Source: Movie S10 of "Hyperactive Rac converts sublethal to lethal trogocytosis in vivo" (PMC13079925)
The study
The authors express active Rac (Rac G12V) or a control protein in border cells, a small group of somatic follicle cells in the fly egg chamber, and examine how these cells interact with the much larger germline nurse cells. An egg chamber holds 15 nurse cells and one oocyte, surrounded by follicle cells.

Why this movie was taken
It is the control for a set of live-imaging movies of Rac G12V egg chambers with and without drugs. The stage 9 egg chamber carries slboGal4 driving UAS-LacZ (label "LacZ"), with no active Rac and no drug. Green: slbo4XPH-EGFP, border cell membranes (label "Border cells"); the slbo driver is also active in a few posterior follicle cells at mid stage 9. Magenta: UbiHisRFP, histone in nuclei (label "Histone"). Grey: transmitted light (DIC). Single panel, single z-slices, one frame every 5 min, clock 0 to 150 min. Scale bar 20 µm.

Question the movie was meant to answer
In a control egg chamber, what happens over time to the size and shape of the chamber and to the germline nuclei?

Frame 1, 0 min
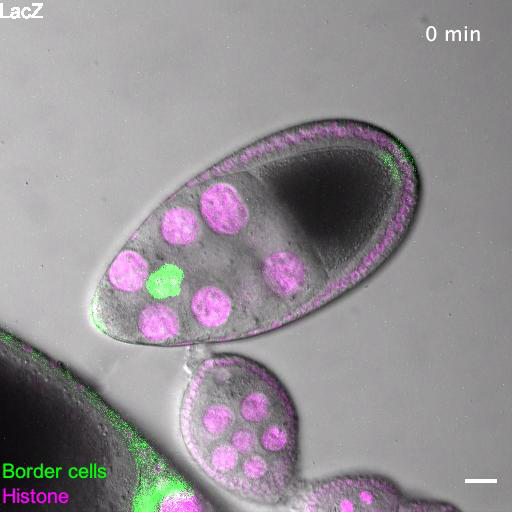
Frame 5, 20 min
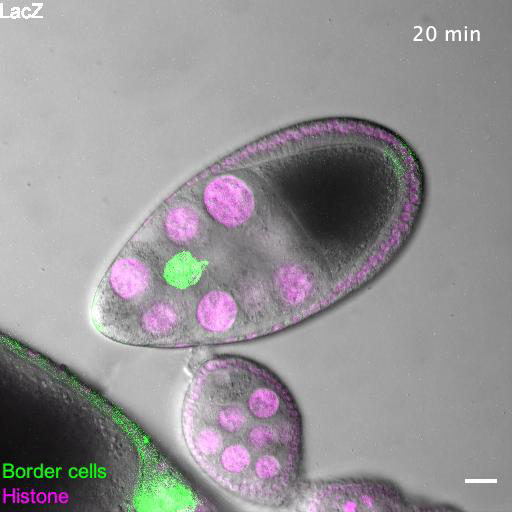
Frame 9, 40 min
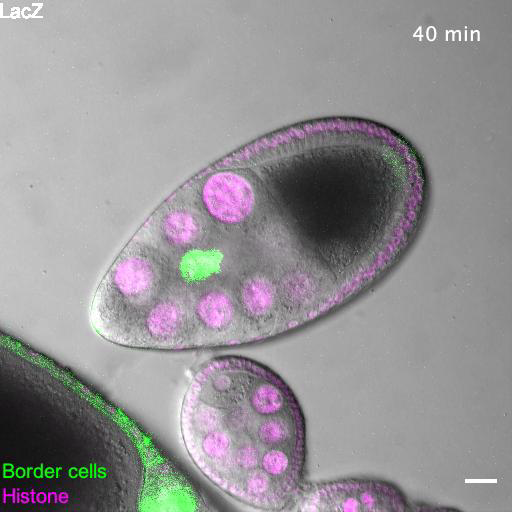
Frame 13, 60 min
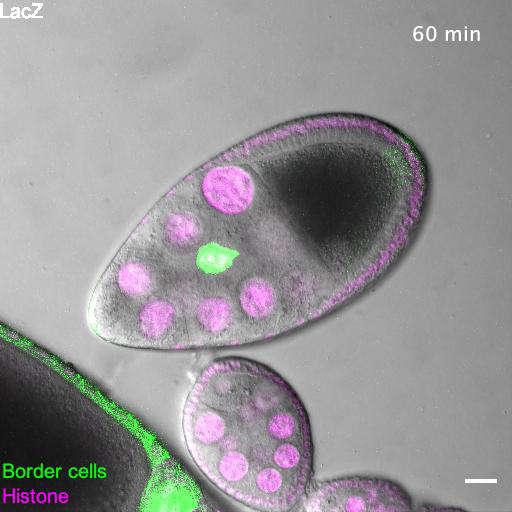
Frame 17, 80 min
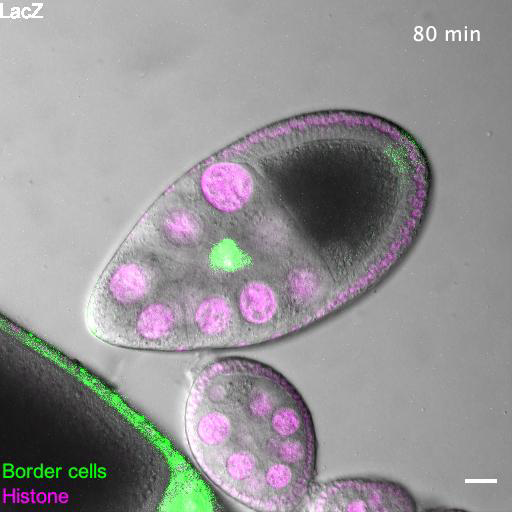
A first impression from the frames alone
The oocyte nucleus of the younger chamber may be migrating from near the posterior cortex toward the oocyte's anterior border. A small nucleus with weak histone signal lies inside the oocyte of the younger chamber. From about 0 to 95 min it shifts steadily in one direction, away from the posterior wall and toward the oocyte-nurse cell border. By eye the shift is about 10-14 µm, with a slight drift toward the side wall, while the posterior wall hardly moves. It then fades from the slice. In other work the oocyte nucleus moves from posterior to an anterior corner around stages 6-7, pushed by microtubules, and this sets the dorsal side. The notes treat every change in this chamber as focus shift, but a steady one-way track fits that poorly. A slow tilt of the chamber could still mimic it.

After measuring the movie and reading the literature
Egg nucleus shift, entangled with chamber turning
In one young fly egg chamber the egg-cell nucleus does shift in the picture, but nearly all the neighbouring nuclei sweep across the same single optical slice as if the chamber were turning, so the movie cannot show whether the nucleus is travelling on its own.

What cannot be tested comes first. Deciding whether this oocyte nucleus migrates needs its position in 3D with chamber motion removed; the movie is one slice. The one test of pure rotation that I could run, a rigid in-plane fit to the nurse nuclei, matched the oocyte nucleus in only 1 of 4 periods. Neither explanation is therefore established.

What is seen: one nucleus, in one chamber, moves about 13 µm on the screen between 0 and 95 min, as the first reader estimated. The shift is about 8 µm along the long axis and about 9 µm sideways. The posterior wall is not still: it moves in by about 4.4 µm along the axis ray and the outline shifts and dilates. How far the nucleus leaves the posterior follicle layer depends on where one measures: +2.6 µm along my axis estimate, 1.4-3.6 µm within 10 degrees of it, and -0.1 to +6.9 µm over a 60-degree fan. The nucleus also ends 9 µm left of the midline, largely because the section widens on the right.

The rest of the germline is moving too. Sixteen of 17 nurse-nucleus tracks sweep left to right across the long axis, while stage 9 nuclei beside them move little and in mixed directions. The oocyte-nurse border changes side. This fits the known rotation of young chambers, in which germline and follicle cells turn together until stage 8 (PMC12424739). Whether it is active rotation or passive rolling is untested.

For chamber motion as the main cause (50-55%): the sweep, the changing section, and the similar anterior drift of left-side nurse nuclei. Against it: the failed fit, sideways motion opposite to the nurse nuclei, and granules that follow the nucleus only weakly and only after frame 12. For real migration (about 40%): the same opposing motion, and a raw speed and lateral route compatible with published migration at 0.14 µm/min (PMC5414183). That study corrected for chamber movement; this track is uncorrected.

Of five other movies, one is testable: in S8 the corresponding nucleus stays 13-15 µm from a posterior spot for 130 min, though it may be at another stage. By eye, nurse nuclei pass through the slice in 3 of 3 single-slice movies opened.

The source paper uses the movie only for stage 9 growth; Fig. 4F shows just the edge of this chamber. Both candidate causes are already in print, so nothing new remains.

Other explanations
1. Real microtubule-driven migration, alone or on top of the turning (about 40%). For: nucleus leaves the midline and nears the left wall against the nurse sweep; gains 1.4-3.6 µm (up to 6.9) from the posterior layer; raw speed about 0.13 µm/min beside the published 0.14 ± 0.02, and the lateral membrane is a published route; stage plausible by eye. Against: the gain is -0.1 to +1.4 µm on rays toward the stalk side; the right-hand widening produces much of the midline offset; raw speed is not corrected for chamber motion; granules move with the nucleus in frames 12-20 (weak).

2. Focus or stage drift without turning (about 5%). For: focus changes in frames 1-6. Against: outline shifts about 0.6 px/frame while nurse nuclei move up to 3 px/frame.

3. Tracking error or wrong nucleus (below 5%). Against: visible by eye in most frames.

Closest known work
Nearest: PMC5414183 (opened at passages), 3D live imaging of oocyte nucleus migration, stages 6-7, 24 migrations, 0.14 µm/min, along anterior or lateral membrane. Same: a one-way shift of similar raw speed. Differs: 3D tracking, corrected for rotation around z and translation; here one nucleus in one slice, uncorrected. Nothing is left as new.

PMC10814754 (opened at passages): review; nucleus central until stage 6B, migration takes about two hours, complete by stage 7.

PMC12424739 (preprint, opened at passages): germ cells and follicle cells rotate together as a rigid body about the long axis until stage 8. Same: sideways sweep in the young chamber, absent in the stage 9 one. Differs: follicle-cell tracking there, germline nuclei here.

PMC11829772, PMC5720821 (abstracts only): chamber rotation.

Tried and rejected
A free peak tracker jumped to the follicle layer, replaced by a seeded disc filter, whose seeds were set by eye. The claim 'only about 3 µm from the posterior wall' was withdrawn as a single figure after the ray fan gave -0.1 to +6.9 µm. The claim that rotation mostly explains the shift was narrowed because the rigid fit matched 1 of 4 periods. DIC patch correlation was weak in the oocyte, and its 'stage9' patch was a poor control near the border cells; stage 9 nuclei served instead. One failed script.

